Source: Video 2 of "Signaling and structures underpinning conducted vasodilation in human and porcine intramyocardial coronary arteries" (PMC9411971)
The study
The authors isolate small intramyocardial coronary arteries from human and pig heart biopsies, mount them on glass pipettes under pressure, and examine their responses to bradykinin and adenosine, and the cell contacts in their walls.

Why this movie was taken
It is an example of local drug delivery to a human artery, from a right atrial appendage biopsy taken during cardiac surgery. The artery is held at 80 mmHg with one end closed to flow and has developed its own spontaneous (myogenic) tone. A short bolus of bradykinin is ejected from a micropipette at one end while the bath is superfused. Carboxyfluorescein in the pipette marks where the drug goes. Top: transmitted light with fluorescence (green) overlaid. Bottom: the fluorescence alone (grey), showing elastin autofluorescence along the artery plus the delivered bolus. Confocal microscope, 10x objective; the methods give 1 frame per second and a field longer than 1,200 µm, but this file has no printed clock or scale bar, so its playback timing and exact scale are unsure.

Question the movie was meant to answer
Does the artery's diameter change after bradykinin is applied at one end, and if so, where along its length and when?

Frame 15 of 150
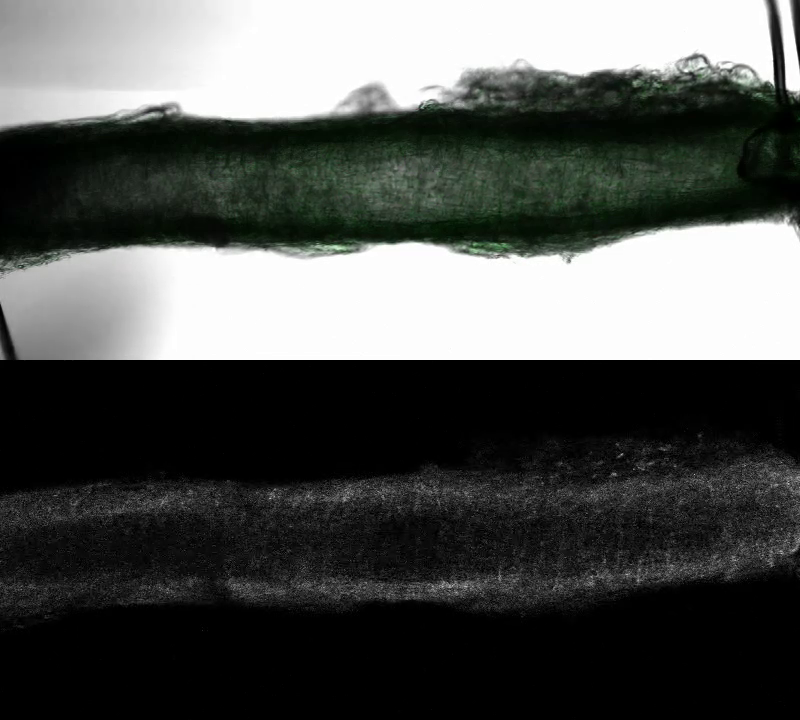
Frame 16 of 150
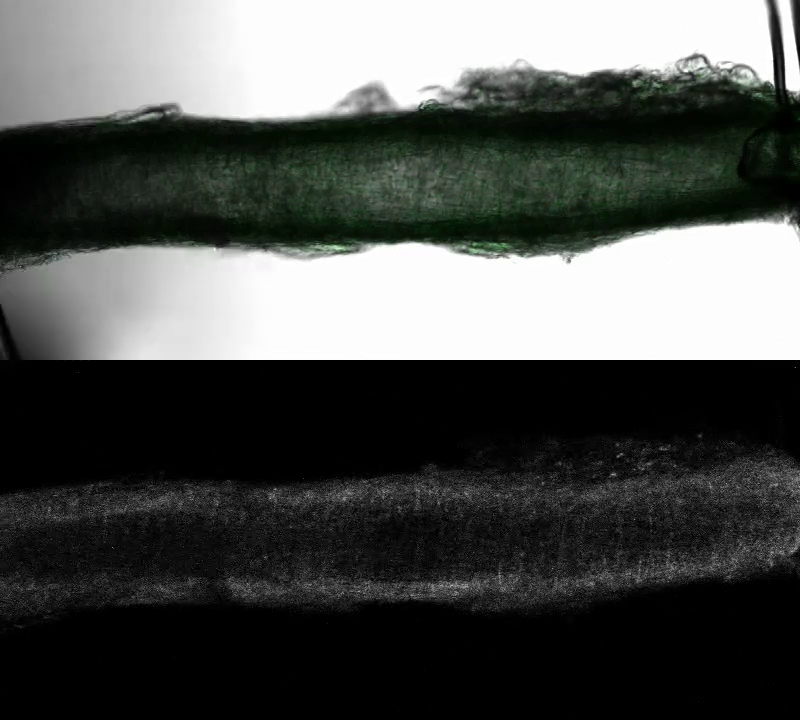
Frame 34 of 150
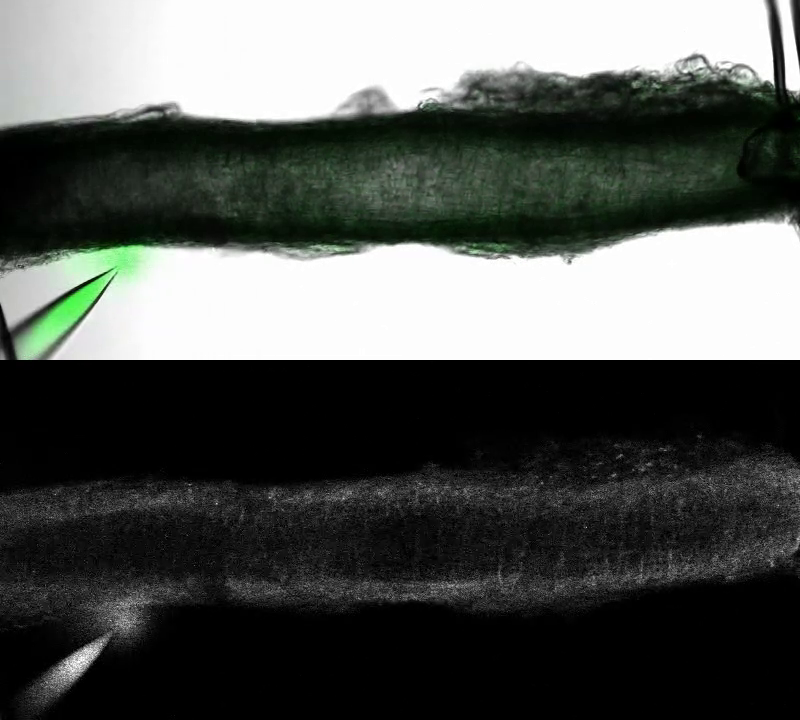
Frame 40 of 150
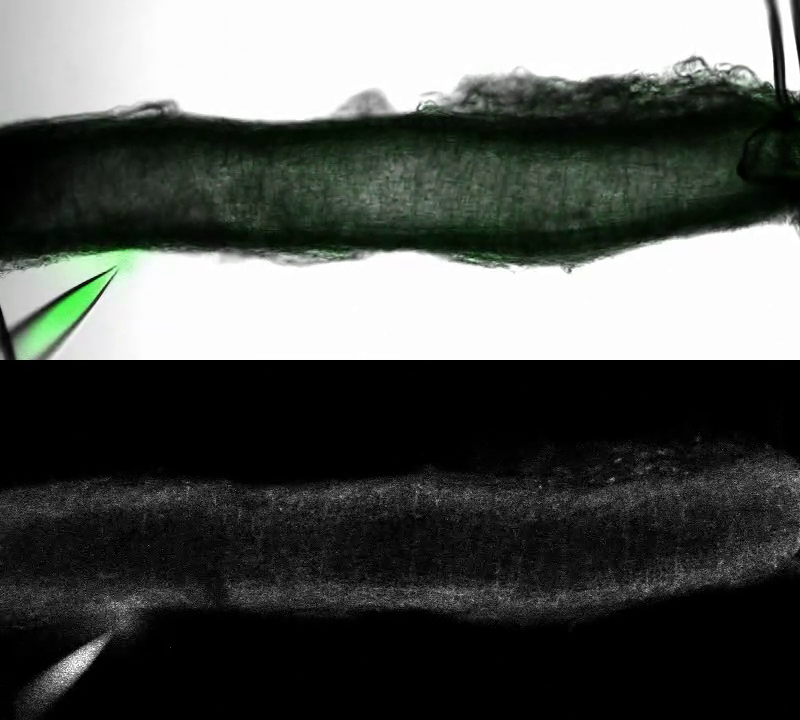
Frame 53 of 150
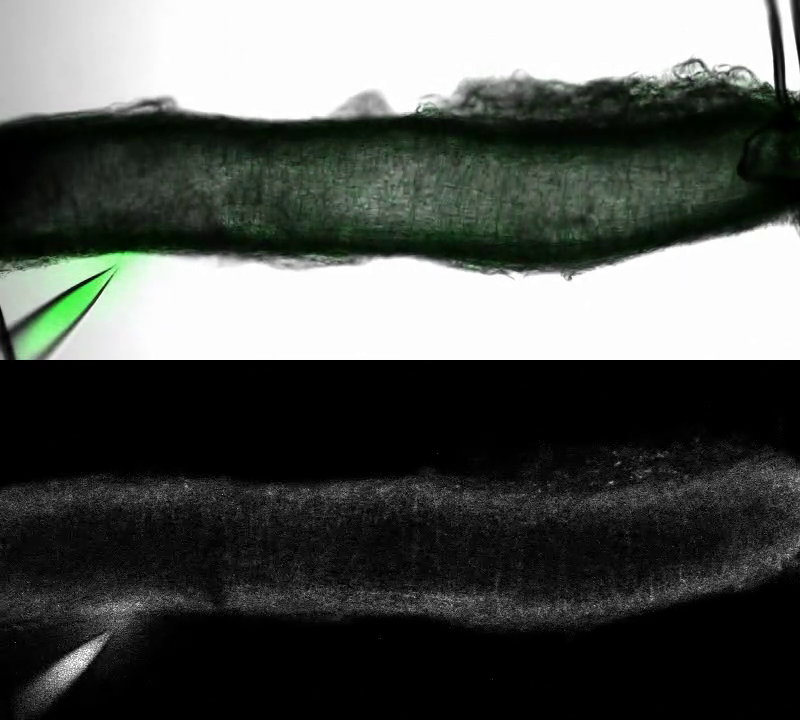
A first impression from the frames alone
Widening spreads beyond the visible drug within one or two frames. Seen: carboxyfluorescein stays beside one end and leans toward that nearer end, yet the untreated opposite wall and the middle widen almost together with the treated wall (about frames 33-34 beside the pipette, 35 in the middle). Known: hyperpolarisation can pass through endothelial and myoendothelial gap junctions for millimetres in other arteries. Inference: a fast signal within the wall recruits muscle the visible dye never reaches. Dilute bradykinin below the detection limit and mechanical pulling by the treated segment remain possible, and the lag is close to the frame interval.

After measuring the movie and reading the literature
Artery widening outruns visible drug: already reported
When bradykinin was puffed onto one end of a small human heart artery, the whole visible length widened within zero to four frames of the treated end although the dye marking the drug stayed near the pipette, which is the spreading (conducted) widening the paper set out to show and plots for this same artery.

A resistance artery must relax along its length, not just where a dilator lands, if blood flow is to rise. This movie was made to show that in a human coronary artery, and it does. What it cannot test is the cause: there is no voltage, calcium, dye-only or junction-block recording to analyse.

I tracked both outer walls. All 49 measurable columns widened, including all 32 beyond about 200 um. Beside the pipette, widening passed 1 px at a median of frame 34. Of the 32 remote columns, 24 followed within two frames and 8 took three or four. By half of the final widening the order was gone. At one frame per second this is a short lag, not a velocity. The pig movie agrees: 51 of 51 remote columns followed within one frame. That is two arteries, not 83 independent events.

Two parts of the first reader's account fail. First, the opposite wall next to the pipette is not untreated. Faint dye appears outside it from frame 31, before it moves, so its prompt movement says nothing about conduction. Second, in the middle the lower wall moves at frames 33-34 mainly because the whole artery shifts sideways; diameter grows from frames 35-36. Tilt is too small to matter.

The stronger part holds. Beyond x=200 no dye is detected in the bath or wall during onset. Two measurements weaken it: dye touches the near wall from frame 24, so effective drug arrival is not timed, and wall fluorescence at x=200-300 creeps up later.

Electrical conduction along the wall is the best explanation, but it rests on the paper's experiments. Raised KCl abolishes remote dilation while blocking NO synthesis does not; bradykinin hyperpolarizes pig muscle; cited earlier work, which I did not open, used gap-junction uncouplers. KCa blockers gave a split result, 3 of 5 arteries. Trace drug below dye detection is the main rival.

This is the source paper's stated result. The legend names it, and Fig 3F plots this artery at positions up to 1,000 um. The same design was published earlier in rat muscle arterioles. A brief remote narrowing before widening appears in only 11 of 32 human and 7 of 51 pig columns, near the limit of edge detection. I would not pursue it. The finding is real in its main part, repeats in the pig, and is already reported.

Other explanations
1) Dilute bradykinin below dye detection reaches the middle (about 0.07). For: carboxyfluorescein 250 nM against 10 uM bradykinin; dye present at the near end from frame 24; late small rise in wall bands at x=200-300. Against: superfusion is directed the other way, no dye beyond 200 px during onset, equal half-times at all distances, and the cited uncoupler result.
2) Mechanical pulling or bending (about 0.03 as cause of the widening). For: the sideways shift precedes remote widening by 1-2 frames, so single-wall motion at frames 33-34 is mechanical. Against: remote diameter rises about 8-17 px and stays up; tilt <0.4%; paper's inner diameter at 1,000 um rises from about 92 to 140 um.
3) Remote NO, flow or pressure (about 0.02). Against: closed end, L-NAME without effect.
4) Focus, splice or display artefact (<0.01). Against: stable baseline, both walls measured, pig repeats.

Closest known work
Nearest: PMC9411971 itself (opened): same movie, same finding, plotted; nothing substantive is left as new.
PMC5215486 (opened in passages): same dye and 1 Hz method with diameters at 0-1,000 um, local and conducted dilatation to ACh, ATP and K+ in rat cremaster arterioles; differs in tissue, species and drug.
PMC12162255 (opened in passages): ACh dilation conducted 2,000 um in mouse cremaster in vivo, whereas a direct NO donor decays with length constant 0.2 mm; differs in species and NO dependence.
PMC6221078, PMC5906692, PMC8861442 (search summaries only): conducted responses in mesenteric arteries and a review of endothelial coupling.

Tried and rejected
Conduction velocity: onset slope is 0.8 frame/mm at 1 px, 0.14 at 10%, about 0 at 25%, so no velocity is claimed. First Video 3 edge tracker failed and was replaced. Fixed-row fluorescence rose with wall movement, so wall-following bands were used. Columns with edge jumps were excluded. One threshold script crashed and was rerun. Search for the cited human uncoupler study did not find it. My earlier full confirmation was narrowed after the far-wall dye test.

